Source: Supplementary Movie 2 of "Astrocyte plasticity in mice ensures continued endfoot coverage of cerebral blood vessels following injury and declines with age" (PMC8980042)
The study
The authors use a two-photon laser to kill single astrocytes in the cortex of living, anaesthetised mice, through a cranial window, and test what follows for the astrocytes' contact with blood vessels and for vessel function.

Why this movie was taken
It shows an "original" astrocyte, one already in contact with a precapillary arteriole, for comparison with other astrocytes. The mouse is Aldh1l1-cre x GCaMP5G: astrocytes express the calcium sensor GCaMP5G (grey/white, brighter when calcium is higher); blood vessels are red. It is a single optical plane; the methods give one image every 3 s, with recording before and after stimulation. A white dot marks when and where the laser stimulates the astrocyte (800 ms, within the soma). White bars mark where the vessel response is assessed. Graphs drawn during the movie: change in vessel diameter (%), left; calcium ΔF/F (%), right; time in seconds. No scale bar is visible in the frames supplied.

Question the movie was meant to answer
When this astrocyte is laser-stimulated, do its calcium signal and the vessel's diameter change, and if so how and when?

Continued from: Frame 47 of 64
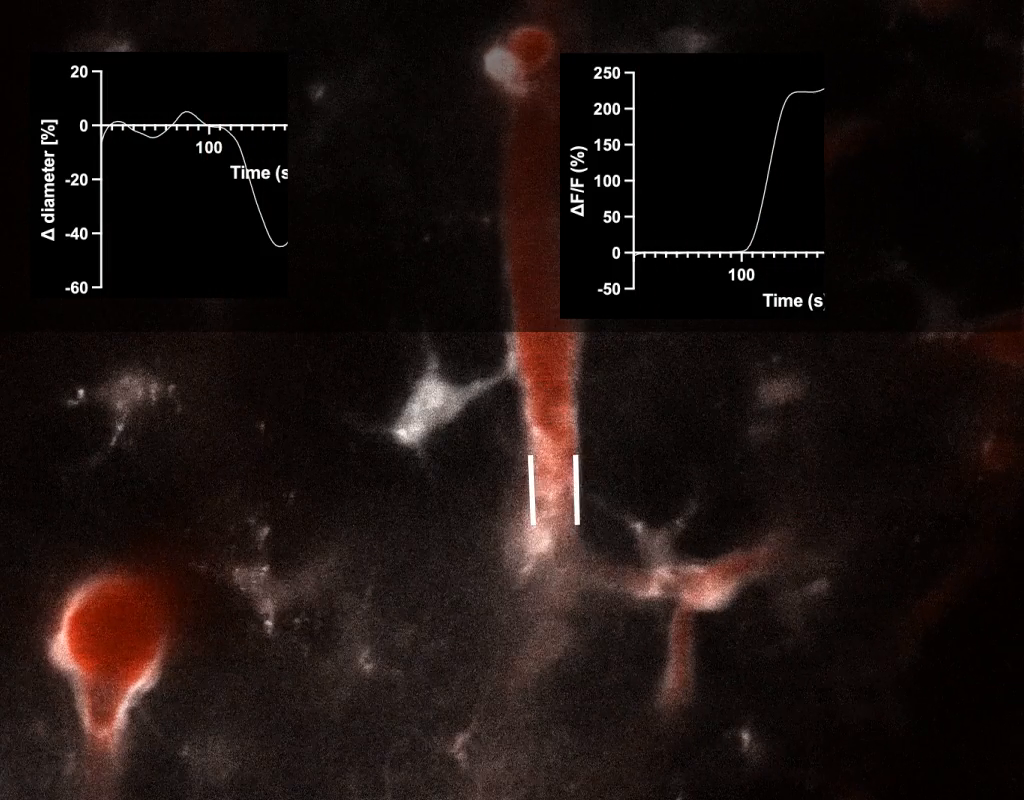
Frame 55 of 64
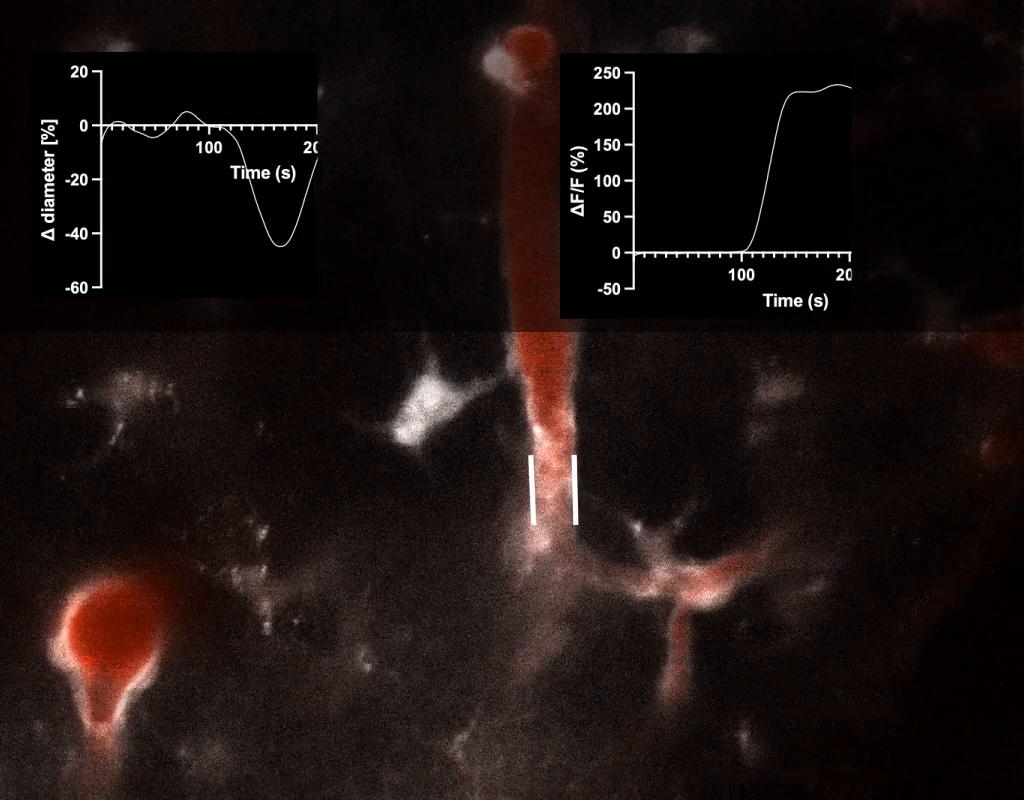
The arteriole reaches its tightest constriction and begins to relax, although the stimulated astrocyte's somatic calcium stays high. In the images the marked lumen narrows to about 28% below baseline and the stretch up toward the astrocyte's contact narrows too; in the next picture the marked lumen has reopened to about 24% below. Diameter on the trace recovers much further, from −45% to about −12% by 200 s, so the upturn I called too small was the start of relaxation, but the traced and imaged vessels differ in size as well as timing.

Somatic ΔF/F peaks near 233% and is still about 230%. Sustained somatic calcium therefore does not seem enough to hold mural cells contracted: constrictor release may wane, mural cells may clear their own calcium, or dilators may take over. The process offers another possibility: near the wall its signal is back to about its pre-laser level when the vessel is tightest, while the soma is about three times its own. Endfoot calcium may thus have fallen before relaxation, unless movement of the wall and tissue has carried the process out of focus. A bright spot that appears on the wall upstream of the bars could be endfoot calcium or sheath bunched by constriction.

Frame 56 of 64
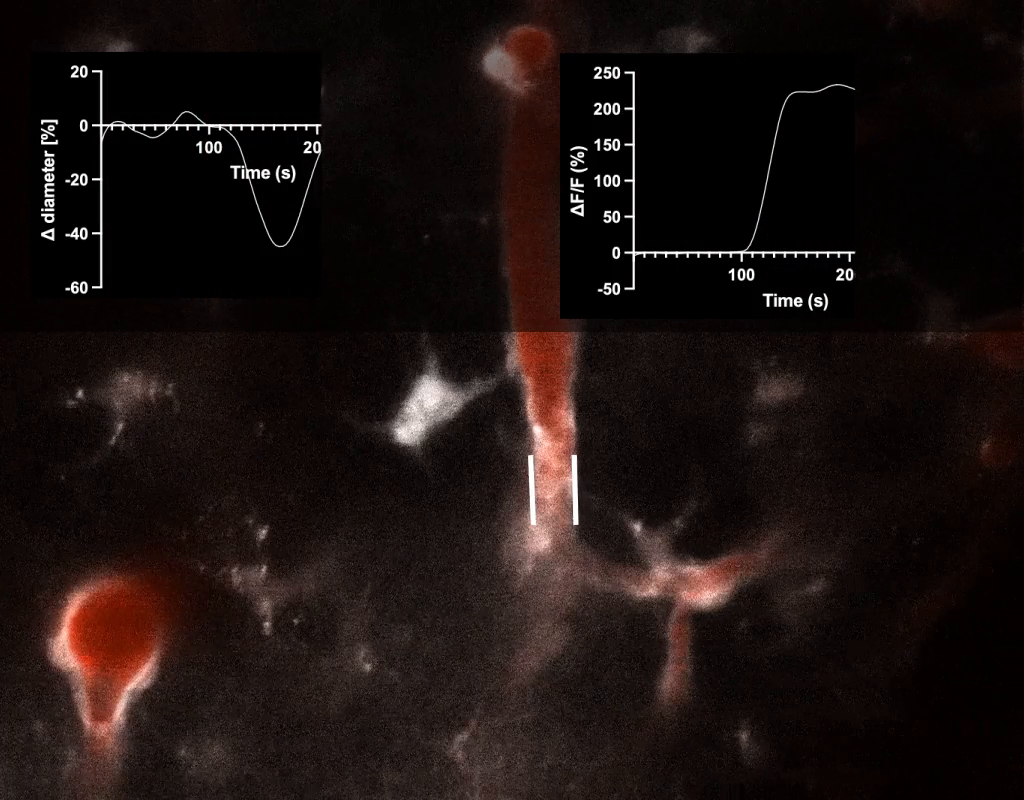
The neurovascular unit has barely changed: the arteriole's trace keeps relaxing, from about −12% to −10%, while the stimulated astrocyte's calcium only edges down, to about 228%. The tissue picture has not refreshed, so the identical look of the vessel, soma and process says nothing about whether relaxation has continued.

That trace now shows relaxation running at nearly 1% per second, a little slower than the constriction. Mural cells could be clearing calcium or losing their constrictor drive, but a smoothed diameter curve cannot separate these. The decline in somatic ΔF/F is far too small to explain the recovery by itself.

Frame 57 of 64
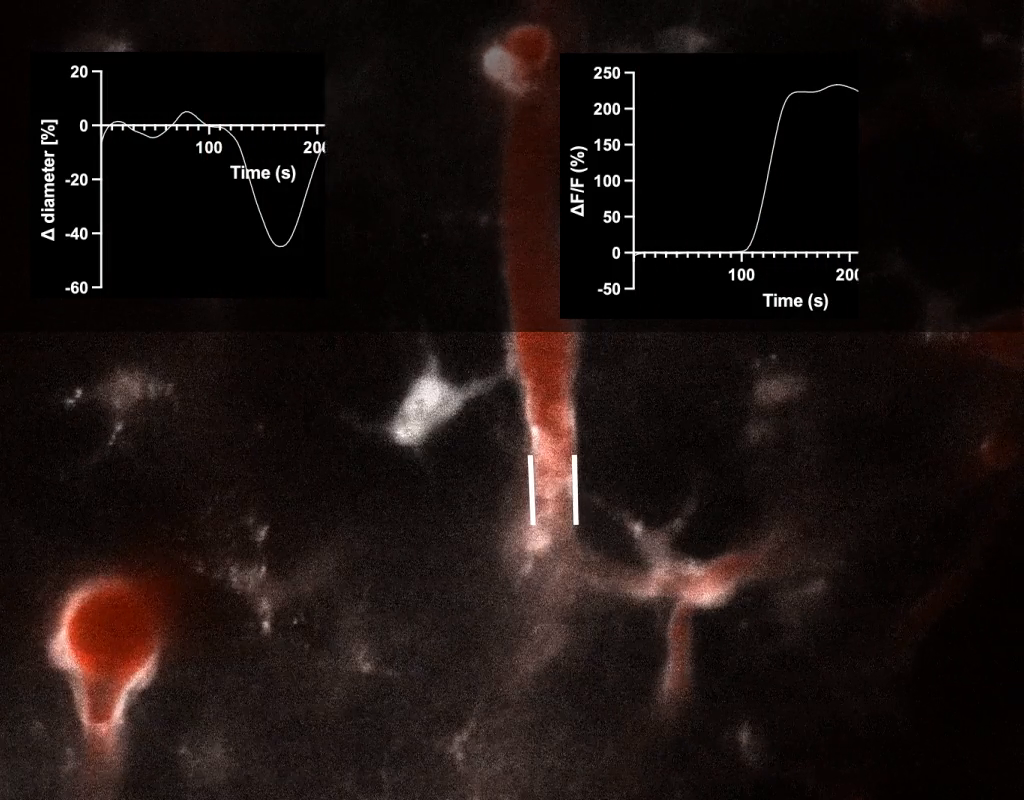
The arteriole continues to relax while the stimulated astrocyte still holds high calcium. Its trace creeps a percent or two closer to baseline, to roughly −8%, and the refreshed tissue picture shows the same direction: the marked lumen has reopened from about 24% to 20% below baseline, with similar small widening upstream. Relaxation of the mural cells is therefore visible in the vessel, but it is far less complete than the trace says. Somatic ΔF/F eases only to about 225%, less than ten points below its peak, so the two signals remain uncoupled on the recovery side.

The astrocyte's process can be followed a little more clearly to the arteriole wall, while fine processes of other, unstimulated astrocytes change slightly in sharpness. Probably the tissue has moved a little through the single focal plane. This keeps focus open as an explanation for the process's dimming toward the wall, yet its signal there remains near its pre-laser level while the soma stays bright. A local fall in calcium, waning constrictor release or the mural cells' own calcium clearance remain possible explanations, none of them tested here.

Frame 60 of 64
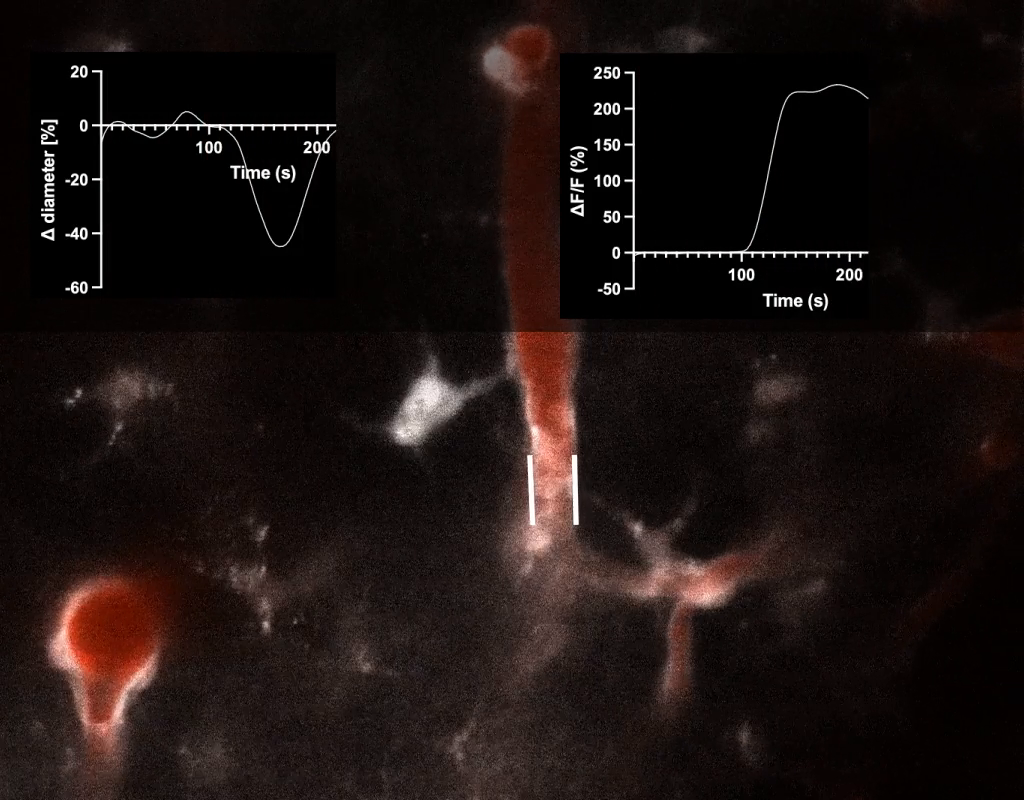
According to its trace, the arteriole has almost completed its relaxation while the stimulated astrocyte still holds most of its raised calcium. Diameter recovers from about −8% to −2%, back within the spontaneous range, and the climb slows slightly as it nears zero, as expected of mural cells returning to resting tone. Recovery this full would suggest that the constriction was reversible, but the last tissue picture still shows a vessel about 20% narrower than baseline, so lasting damage to these mural cells cannot be dismissed from the trace alone.

Somatic ΔF/F now falls more clearly, to about 215%. Pumps may be beginning to clear calcium, but the drop is under a tenth of the peak and comes after relaxation began, so it cannot have triggered it. If GCaMP5G is near saturation, a larger early fall in calcium could be hidden.

The imaged vessel, soma and process do not change because the tissue picture is refreshed less often than the graphs; this interval adds no direct evidence on either recovery.

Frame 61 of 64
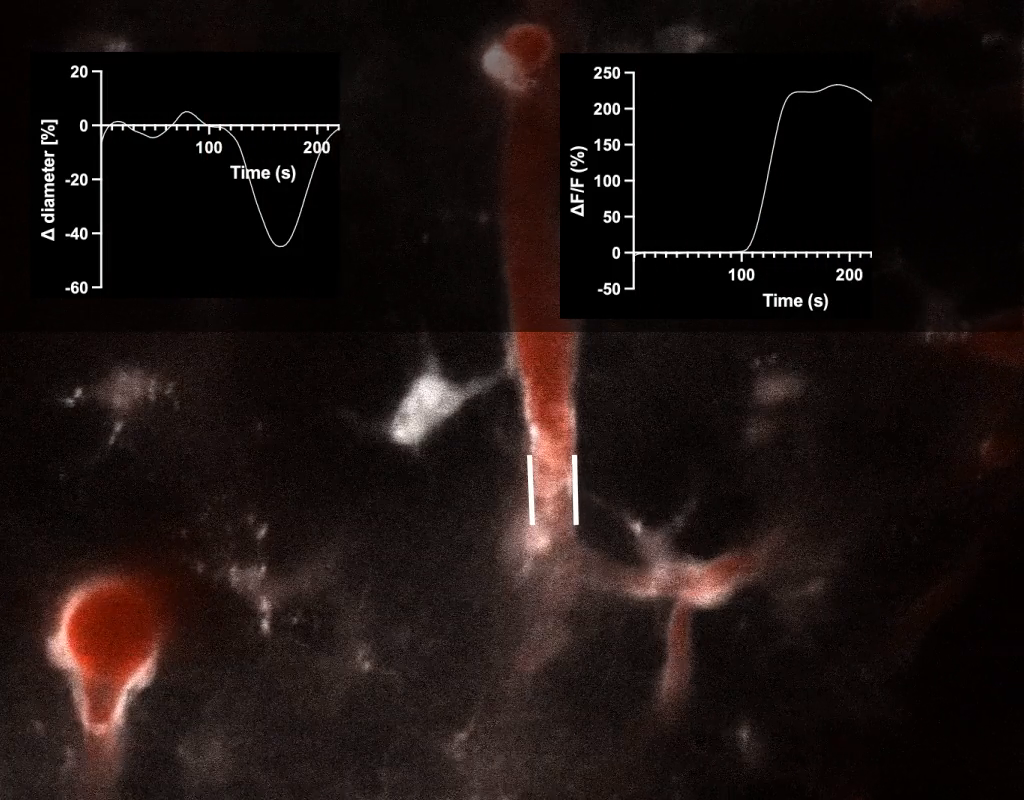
The arteriole's trace nears its resting calibre while the stimulated astrocyte's calcium has, on the graph, only begun to decline. Diameter edges from about −2% to −1%, still climbing gently, without rebound dilation so far. Somatic ΔF/F slips from about 215% to 212%, but the refreshed picture shows a soma as bright as before, so even this slow clearance rests on the graph.

The new picture shows the imaged arteriole reopening a little more, to about 18% below baseline between the bars and roughly 6–8% below it nearer the astrocyte's contact. The marked segment has thus regained about a third of its narrowing, where the trace claims almost all. A delay of one picture cannot bridge that gap, because the trace was already within about 8% of baseline one picture earlier. The diameter line may have been measured slightly differently or scaled by smoothing. Mural cells are relaxing, but whether they return fully to resting tone is not settled.

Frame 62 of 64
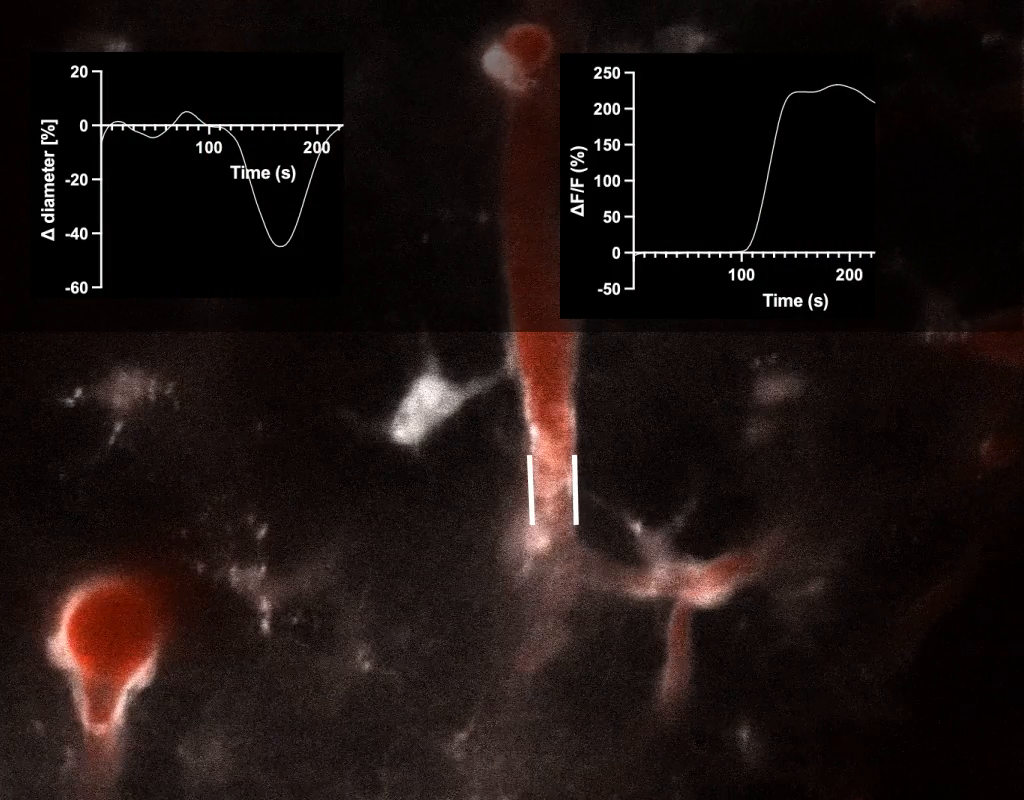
The arteriole's trace reaches its resting calibre, moving from about −1% to 0%, while the stimulated astrocyte still keeps nine-tenths of its peak calcium signal. Somatic ΔF/F slips from about 212% to 210%, a decline of roughly 1% per second, far slower than its rise of several percent per second. Calcium clearance by pumps is therefore probably slow or opposed by continuing entry or release, although lasting laser injury or near-saturated GCaMP5G would look similar.

The trace is still climbing gently as it meets zero: mural cells could settle here or relax slightly past resting tone. The arteriole, soma and process look the same as before because the tissue picture has not refreshed, so this interval adds no direct evidence that the vessel has reopened further.

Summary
Astrocyte endfeet wrap the arteriole, and its unlabelled mural cells set its calibre. For the first 100 s, traced calcium stayed flat and traced diameter drifted within about 5%, while the target astrocyte's soma faded by roughly 40%, probably through focus drift. The laser then struck this left-hand astrocyte, whose process ends on the arteriole. On the graph, calcium rose from about 100 s, plateaued near 220% by 150 s and peaked near 233% at about 190 s. In the images the soma rose to about three times its pre-laser brightness and stayed there. The process brightened two- to threefold but, near the wall, was back near its pre-laser level when the vessel was tightest. Traced diameter left its baseline range near 125 s, reached −45% at about 165 s and returned to zero by about 222 s, with calcium still near 210%. The imaged lumen narrowed later and less, by about 28%, and had recovered to about 18% below baseline at the end. Constrictor release from the astrocyte could make mural cells contract; later loss of that drive, or their own calcium clearance, could let them relax. None of these mechanisms was tested.

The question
Yes: calcium rises strongly and the arteriole constricts. Frame 31 shows the dot and early calcium response, frame 39 the brighter astrocyte and falling diameter trace, frame 49 the narrowest vessel, and frames 53–61 its partial reopening. By the graphs, constriction leaves baseline about 20 s after calcium starts rising, and recovery is complete by frame 62. The movie answers clearly that both change and in which direction, but only partly how much and when: the tissue picture refreshes only about every fourth frame, calcium rises on the graph before the dot, and the images show a smaller constriction and only about a third of the recovery. One cell without a laser control cannot prove that astrocyte calcium caused the constriction.

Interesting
First, the vessel begins to relax while somatic calcium stays high, but the process near the wall has already dimmed. Calcium near the endfoot may fall first, or constrictor release may fade. The paper's companion movie of a replacement astrocyte also shows diameter recovering on its graph while somatic calcium stays raised. I am fairly confident of the mismatch with the soma; confidence in an endfoot fall is low, because the tissue creeps and the wall moves. Imaging endfoot and mural-cell calcium together, at higher speed and in several planes, would test this.

Second, narrowing is about 28% between the bars but roughly 7–14% near the astrocyte's contact. Mural cells may differ in contractility, or a signal may spread along the wall. Confidence is moderate, because one plane can mislead. Mapping diameter along the vessel in labelled mural cells, with gap junctions blocked, would help.

Third, the stimulated soma looks broader as well as brighter after the laser, while the astrocyte by the side branch shows no comparable rise. The soma could be swelling from injury, with the calcium response largely confined to this cell. Confidence in swelling is low, since brightness and focus can mimic it; a calcium-independent volume marker, a viability dye and an off-cell laser control would test it.

